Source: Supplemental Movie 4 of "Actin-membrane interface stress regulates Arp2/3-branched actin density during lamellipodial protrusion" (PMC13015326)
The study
The authors use mouse fibroblasts whose Arp2/3 complex, which nucleates branched actin, is fluorescently tagged at its own gene. They ask how the coating under the cell, signalling and mechanical conditions affect branched actin in lamellipodia, the flat protrusions at the cell edge.

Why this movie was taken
To compare a nucleation-promoting factor that activates Arp2/3 with Arp2/3 itself, in cells on different coatings. Here live fibroblasts sit on glass coated with fibronectin, a matrix protein that engages integrins. No drug treatment is stated. Left panel: mEmerald-WAVE1 alone, in grey. Right panel: the same field merged, apparently with WAVE1 in green and endogenous Arpc2-mScarlet (an Arp2/3 subunit) in magenta, so overlap looks white. Confocal imaging; the clock runs from 00:00 to 50:00, apparently min:s, over 101 frames, so about 30 s apart. Scale bar 10 µm.

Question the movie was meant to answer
Where are WAVE1 and Arp2/3 in the cell, and how do their distributions relate as the cell edge moves?

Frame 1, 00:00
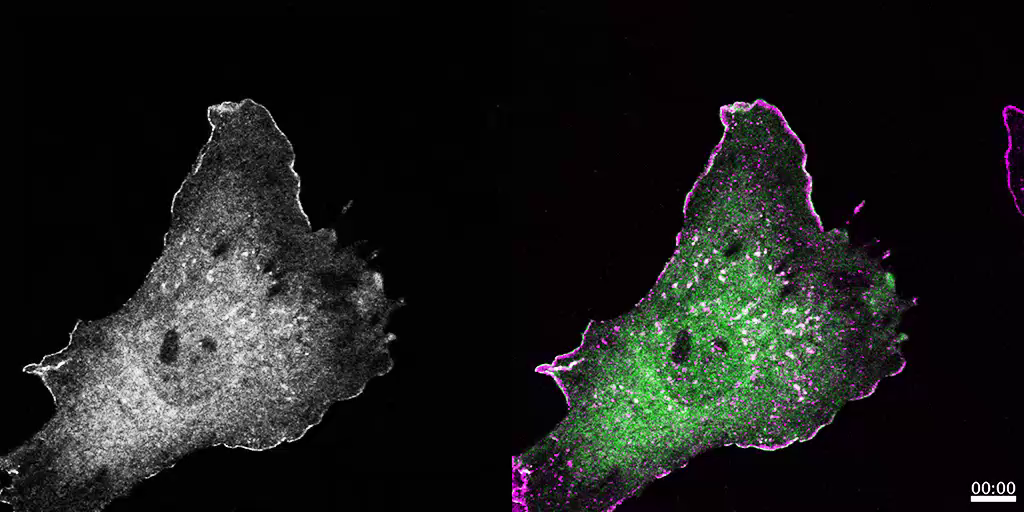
This fibroblast pushes its edge outward with lamellipodia, sheets of branched actin. From other work, Rac signalling, promoted by integrins gripping fibronectin, activates the WAVE complex at the very edge of the lamellipodium, which recruits and switches on Arp2/3 (PMC8478917). Arp2/3 starts new filaments as branches off existing ones. Growing tips push the membrane while the network flows rearward, carrying Arp2/3 until the branches come apart. WAVE should therefore mark where branching starts, and Arp2/3 the network already built. The movie tests whether the two stay matched as the edge moves.

The cell already has several WAVE1-rich edges: around the upper lobe, at the pointed left corner and along the lower margin. There WAVE1 forms a thin line at the membrane, with Arpc2 overlapping it. On both flanks and the tip of the lobe, Arpc2 peaks about 0.1–0.2 µm farther inside, as expected if branches are made at the membrane and move back; a misaligned channel would shift opposite flanks the same way. The ragged right side, with thin spikes that are probably retraction fibres, mostly lacks this paired line and carries diffuse WAVE1 patches, so it may be withdrawing; later frames must show that. Much WAVE1 is diffuse in the cell body, probably a cytosolic reserve. Interior Arpc2 puncta, some overlapping WAVE1, may be endosomes. A neighbour's edge carries Arpc2 without visible mEmerald-WAVE1, probably because it does not express the construct.

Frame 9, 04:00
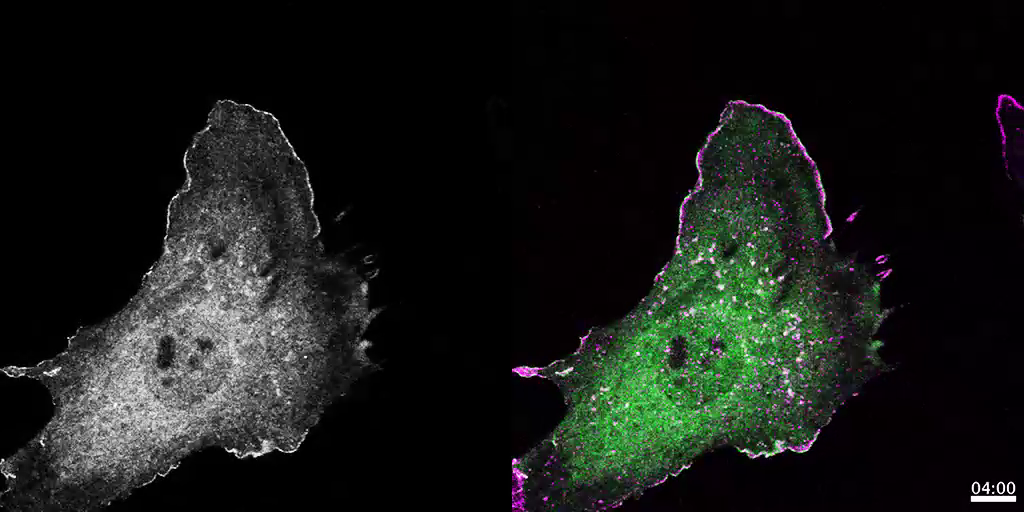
The cell is redistributing its protrusion, widening the upper lobe while the ragged right side withdraws, which confirms the retraction suspected earlier. Both flanks of the lobe move outward by roughly 2–3 µm, with WAVE1 kept as a thin line at the advancing membrane and Arpc2 just behind it. The tip gains almost nothing, so having both proteins does not guarantee net advance; rearward flow or membrane tension may offset assembly there.

On the lower right, the edge loses its WAVE1 and Arpc2 lines as it pulls back 5–6 µm, probably because branching stops and contractility wins. The WAVE1 patches left on that edge contain Arpc2 in about the proportion found in the cell body, so they are probably heaped cytoplasm rather than sites of WAVE activation. Outside the edge, small islands of membrane stay attached to the fibronectin by thin tethers, and from 01:30 two open into rings outlined strongly by Arpc2. They are therefore probably still building branched actin, cut off from the retreating sheet.

The lower margin creeps outward, then its WAVE1 line thickens into irregular folds that overlap Arpc2, probably a ruffle lifting. The left corner draws out into a narrow process with both proteins.

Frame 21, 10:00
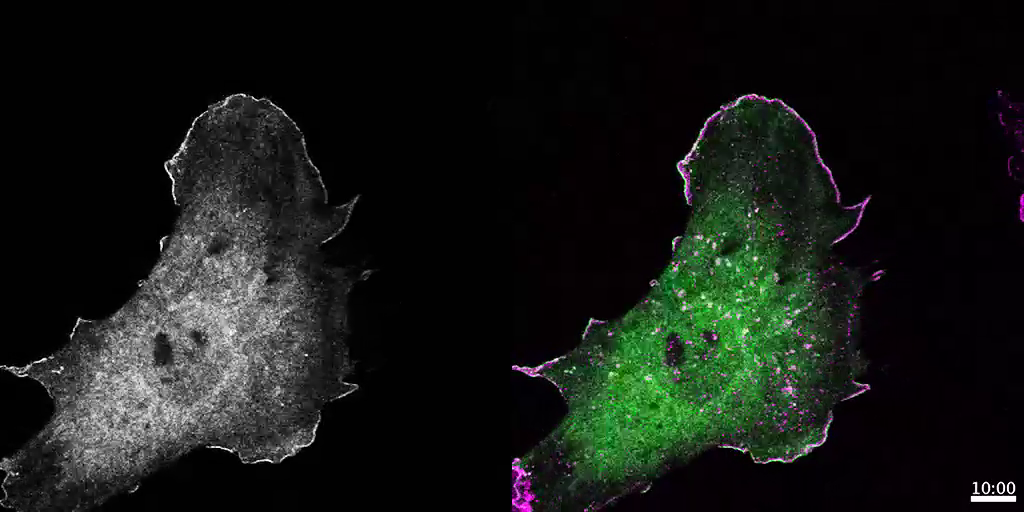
The cell is concentrating branching on selected stretches of edge. The upper lobe broadens and rounds by about 2–4 µm per flank, its tip edging forward, with WAVE1 and Arpc2 still paired along its rim. Below the left flank, the once continuous lines break up and the neck stops advancing.

At the lobe's right base, the margin reaches the nearest Arpc2-rich island by 06:00, then quickly builds a pointed wedge lined with both proteins, whose tip lies where the island was. Probably that island sits on a retraction fibre still adhering to fibronectin, giving the new lamellipodium a ready foothold. Farther down, one ring shrinks away while the other enlarges until about 08:30, carrying both proteins, and then shrinks as well, so these tethered flaps remain active for minutes.

The right side retracts up to about 7 µm further and its diffuse WAVE1 patches disappear. A small two-protein wedge appears below them. The lower margin flattens its folds and advances, ruffling again briefly around 09:00.

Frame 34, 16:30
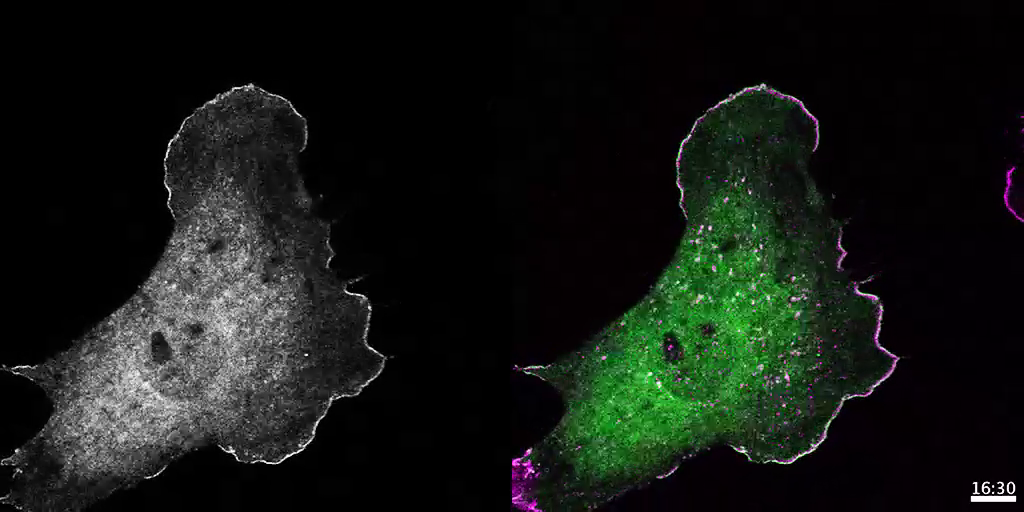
The cell switches its formerly retracting right side back into protrusion, while other edges shut down. The small wedge seeds this reversal: by 11:00–12:00 WAVE1 and Arpc2 appear together in new scallops just above it, and by 14:30 these have merged into one continuous line. The edge advances about 5–7 µm, leaving a thin sheet poor in cytosolic WAVE1. Such sideways spread probably reflects Rac–WAVE positive feedback recruiting neighbouring membrane. The proteins appear together within the 30 s sampling. Arpc2 still peaks about 0.1 µm inside WAVE1 on this right-facing front, as it does on the left-facing side of the lobe, so the offset fits branches moving back from the membrane rather than channel misalignment.

Meanwhile the upper lobe's right flank loses both lines and pulls in 4–5 µm, although its tip gains about 2 µm. The outer part of the wedge at its base collapses too, but from about 14:00 small two-protein scallops light up along the wedge's foot, so branching there shrinks back without ending. The last tethered ring collapses into a spike, and the new front nears its base. The left flank's small tabs vanish, leaving a smooth, concave side probably under tension. A shared WAVE or actin supply, or membrane tension, might link these gains and losses.

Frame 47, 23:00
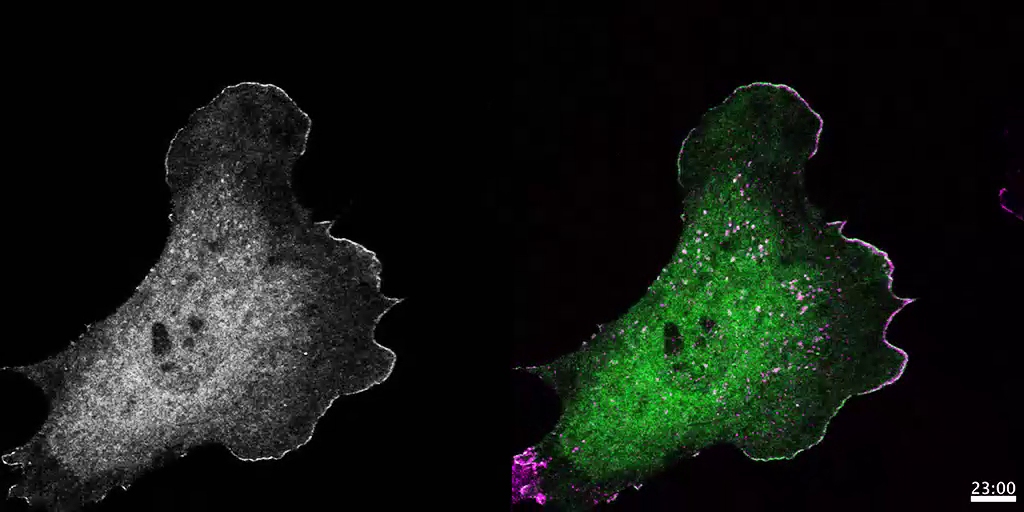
The cell extends its reactivated right side up toward the lobe's base, making this flank its main growing front. Small two-protein scallops at the base enlarge from 17:30, sharpen into points by 20:00, then fuse by 22:00 into a broad, rounded sheet. This upper stretch gains about 7–10 µm, while the lower tip gains only about 2–3 µm. By 18:30 one pointed corner has formed exactly where the last tethered spike was attached, and membrane between the points fills in as they stall or merge. The points are therefore probably adherent fibres or actin bundles, with branched networks expanding between them.

WAVE1 and Arpc2 stay paired along this front. On the lobe's upper left shoulder, both lines fade together from about 20:30 to 23:00 while the membrane there barely moves, so the cell probably stops recruiting WAVE there before any retraction. Along the lower margin, which also stays put, WAVE1 persists while Arpc2 weakens. Bleaching explains part of that loss, but at the same moment the growing front carries about twice as much Arpc2 per WAVE1, suggesting that WAVE1 can remain where branching is weak. The simultaneous dimming fits competition between edges but does not prove it; local loss of Rac signalling could do the same.

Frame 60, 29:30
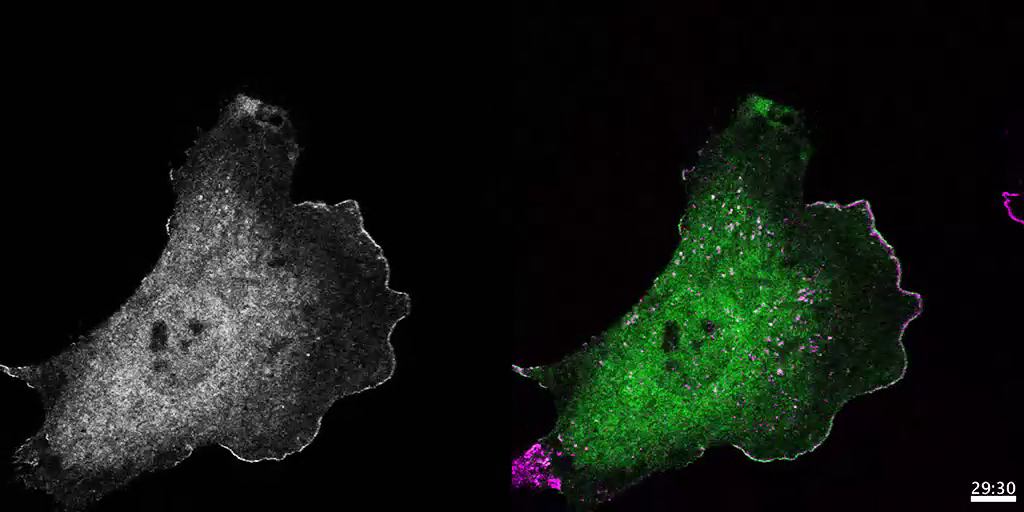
The cell pulls in its upper lobe and commits to the right flank. The lobe's left shoulder, whose WAVE1 and Arpc2 lines had already faded, withdraws first, from 23:30, and has lost about 3 µm by 26:00. The lines then dim around most of the remaining rim while the tip still nearly holds, and by 27:30 the whole crown pulls in, the tip losing about 3 µm by 29:30. Over most of the rim the lines halve about a minute before the edge has withdrawn 1 µm. This order suggests that branching fails first and contractility or membrane tension then draws the unsupported sheet back. Diffuse WAVE1 rises at the shrinking tip with Arpc2 in the same low proportion as in the cell body, so cytoplasm probably thickens there rather than WAVE1 being activated; the dark hollows may be vacuoles or membrane folds.

The right front adds new points beside the lobe at 24:00, then fills between them by 27:30, advancing its upper corner about 6–7 µm with both proteins still paired. Its lower scallop gains almost nothing, and the lower margin keeps a line with little advance. Lobe loss coinciding with flank growth, with the cell's area nearly constant, again fits competition, but the flank began spreading well before the lobe collapsed, so material freed by the collapse cannot have started it.

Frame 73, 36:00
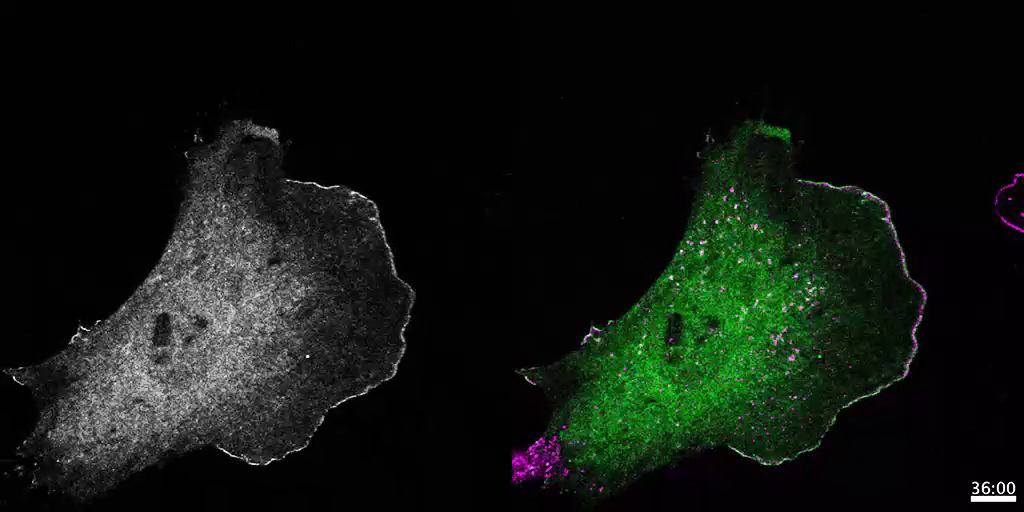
The cell turns its right flank into one coherent front while steadily withdrawing the upper lobe. The lobe tip pulls in about 5–6 µm over the interval, keeping a compact WAVE1-rich band in which Arpc2 rises only in proportion, as in the cell body. The hollows there disappear by 33:00 as the tip compacts, which supports thickened cytoplasm over active branching.

The lobe's left flank makes one brief attempt at protrusion: two-protein scallops enlarge by 30:30 and spread toward the tip by 31:30. They then fade, leaving specks outside the withdrawing edge by 36:00. Recruiting both proteins therefore did not secure a lasting protrusion, probably because adhesion was weak or contractility prevailed.

The right front fills the recesses between its points and advances about 4 µm along its upper margin, rounding into a smoother arc with WAVE1 and Arpc2 still paired. Its farthest point gains only about 1 µm, so growth is mainly sideways filling. A small two-protein ruffle appears near the left corner by 36:00, so branching is not confined to the dominant front.

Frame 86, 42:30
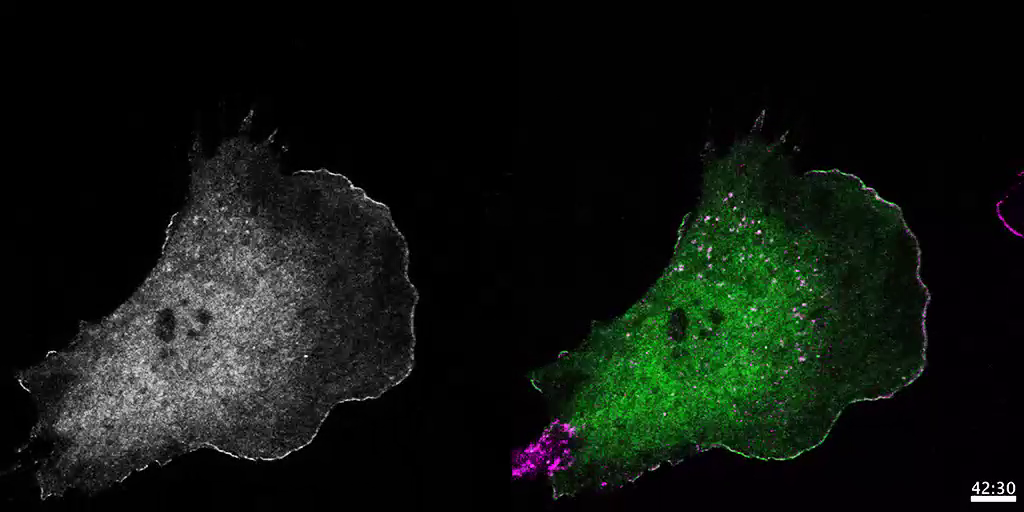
The cell is becoming more polarised: it spreads the right flank while drawing in the old lobe and the left end. The right front gains about 3–4 µm at its upper shoulder, which throws up short-lived two-protein folds around 37:00–38:30, and about 3 µm along its lower shoulder. Its farthest point gains under 1 µm, so filling sideways, now on both sides of that point, still dominates. WAVE1 and Arpc2 stay paired, though the stalled farthest point carries nearly twice as much Arpc2 per WAVE1 as the advancing upper margin. Arpc2 abundance alone therefore does not predict advance.

The lobe tip withdraws about 4 µm and its WAVE1 band disperses by about 40:30, again fitting compacted cytoplasm. A slender loop carrying both proteins emerges there by 38:00 and lengthens into a spike, so the retracting tip is not wholly inactive.

The left-corner ruffle folds, spreads, then fades by 42:30, and the corner pulls in about 3–4 µm. New lines persist on the lobe's left flank from 39:00, and small two-protein scallops spread along the lower-left margin, probably local Rac–WAVE activation that contractility prevents from expanding.

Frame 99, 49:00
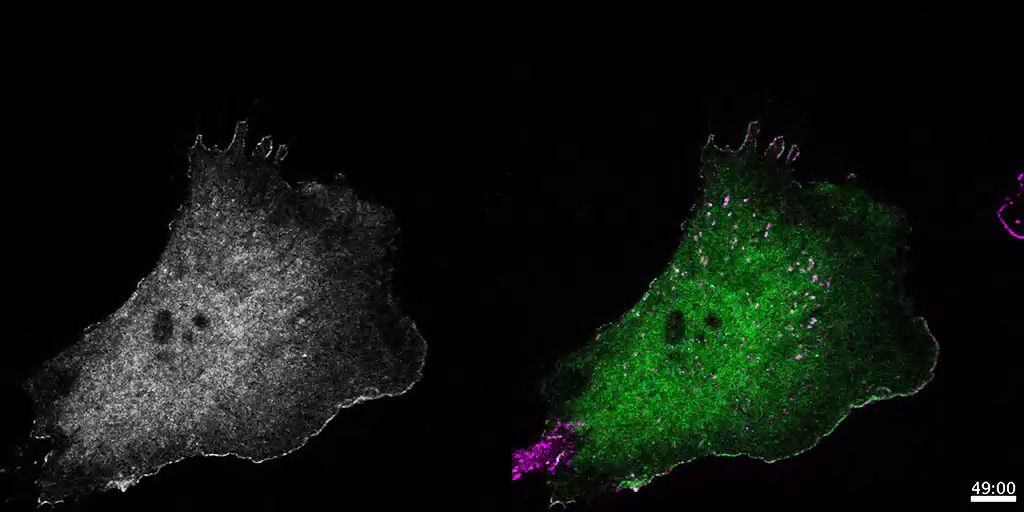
The cell breaks up the coherent right front it had been building and returns branching to other edges. WAVE1 and Arpc2 lines weaken along the middle of that front from about 44:00 to 46:00 as a notch forms, in most places falling by half about a minute before the edge has pulled in 1 µm. The upper margin keeps its line longer, then breaks into folds by 48:00, and by 49:00 both stretches have pulled in roughly 3–5 µm with little of either protein left in a line. The diffuse WAVE1 in those folds has Arpc2 in the proportion of the cell body, so it is probably heaped cytoplasm. Loss of branching probably leaves the sheet unable to resist contractility or membrane tension. The lower tip keeps both proteins and gains about 2–3 µm, and the left corner withdraws about 3 µm more.

Meanwhile the withdrawn lobe reactivates: from about 44:30, specks and slender spikes along its old rim widen into fingers and loops outlined by both proteins, probably spreading along adherent retraction fibres. The lower-left margin also advances about 2–3 µm, ending in a fold carrying both proteins, probably a ruffle. These gains begin as the right front weakens, consistent with competition, though independent local Rac changes remain possible.

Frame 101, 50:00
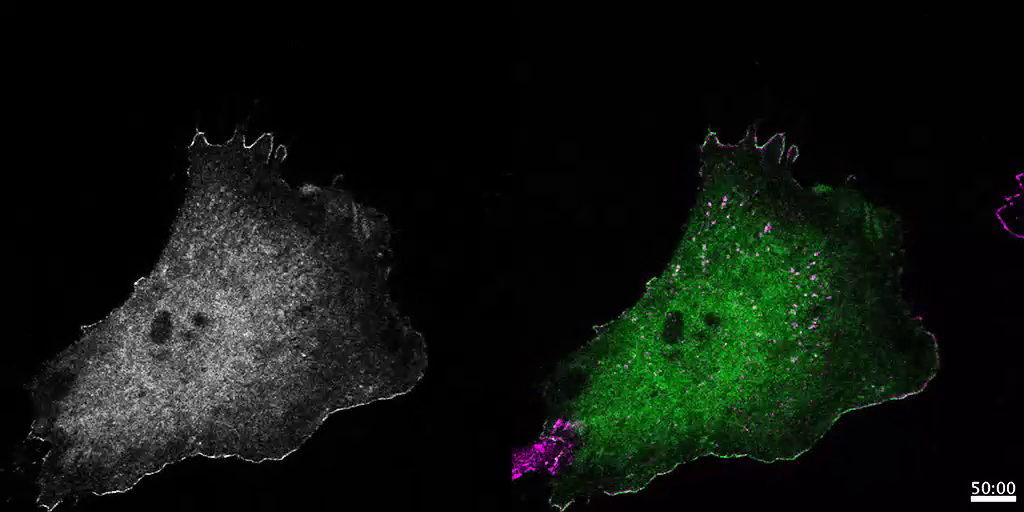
The cell is still shifting its branching between edges, and the old lobe now builds small sheets between its fingers. The middle finger loses most of its lines and shortens by about 2 µm, while the finger at the lobe's left corner gains about 1.5 µm. The loop beside the middle finger merges with the membrane at its base into a broader flap edged by WAVE1 and Arpc2, probably as branched networks fill between adherent fibres. A small WAVE1-lined tab bulges from the left flank by 49:30, then holds.

On the lower-left margin, the fold flattens within 30 s into a thin two-protein line, supporting a transient ruffle. The underside of the lower right tip unfolds too and gains about 1 µm. At the tip's farthest edge, which barely moves, both lines are dimming by 50:00, so that edge may be losing its branching as well. The broken right front does not recover.

Across the movie, WAVE1 and Arpc2 rise and fall together at the edge, both are strongest where it advances, and Arpc2 lies just inside WAVE1; yet their pairing does not guarantee advance.

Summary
This fibroblast moves its edge with branched actin. From other work, Rac activates the WAVE complex at the very edge of lamellipodia, where it recruits Arp2/3 (PMC8478917), and the branched network pushes outward unless contractility, membrane tension or poor adhesion prevails.

The cell repeatedly reassigns this machinery while its area stays within about 7%. From 00:00 to 10:00 it broadens an upper lobe lined by WAVE1 and Arpc2 while its right side withdraws. From about 11:00, small wedges and scallops carrying both proteins restart that side, fusing by 22:00–23:00 into a broad sheet. Both lines fade on the lobe's left shoulder from 20:30 while it holds still; the shoulder withdraws from 23:30 and the whole lobe by 27:30, so branching probably fails before contraction wins. The right sheet fills its recesses and becomes one smooth front by 42:30. That front loses both proteins in its middle by 46:00 and retracts by 49:00, while its lower tip, the lower-left margin and fingers on the old lobe protrude.

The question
WAVE1 and Arpc2 form matching thin lines along protruding edges and rise and fall together within 30 s. Arpc2 peaks about 0.1 µm inside WAVE1 on edges facing opposite ways, so channel misalignment cannot explain it, and its band reaches farther inward. This fits activation at the membrane and rearward carriage of branches, although the distance is below optical resolution. Both are stronger where the edge advances, and at WAVE1-lined edges Arpc2 per WAVE1 tends to be higher there too. Exceptions exist: the lobe tip holds both at 04:00 without advancing, the lower margin keeps WAVE1 with little Arpc2 at 23:00, and the stalled right point is Arpc2-rich at 36:00–42:30. Diffuse WAVE1 on retracting edges is probably heaped cytoplasm. Arpc2 bleaches strongly, so ratios compare only within a frame. In the poly-L-lysine cell of Movie 3, Arpc2 extends several micrometres behind the WAVE1 line; here it falls off within about 1.5 µm. One cell per coating cannot establish causality or a fibronectin effect.

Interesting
1. The cell trades fronts: lobe loss accompanies right-flank growth (23:00–29:30), and other edges restart as that flank breaks up (44:00–50:00). Edges may compete for WAVE or actin, or communicate through membrane tension, which limits secondary fronts in neutrophils (PMC4900667). The timing is clear, the mechanism uncertain. Local photoactivation of Rac at one edge, with tension measured and WAVE1 tracked elsewhere, would test this.

2. Membrane islands and spikes left by retraction keep or regain both proteins, and new sheets grow to them: the wedge at 06:00, a corner of the right front at 18:30, the lobe's fingers from 44:30. Adherent retraction fibres may template new lamellipodia. I am moderately sure of the sequence, less sure of adhesion. Imaging paxillin and cutting fibres with a laser would test whether attachment is needed.

3. Interior Arpc2 puncta, some overlapping WAVE1, persist throughout; their apparent thinning can be explained by bleaching. They may be endosomes, where WASH activates Arp2/3 (PMC8047104). Confidence is low: focus or bleed-through could contribute. WASH and Rab markers, single-colour controls and WASH depletion would test this.

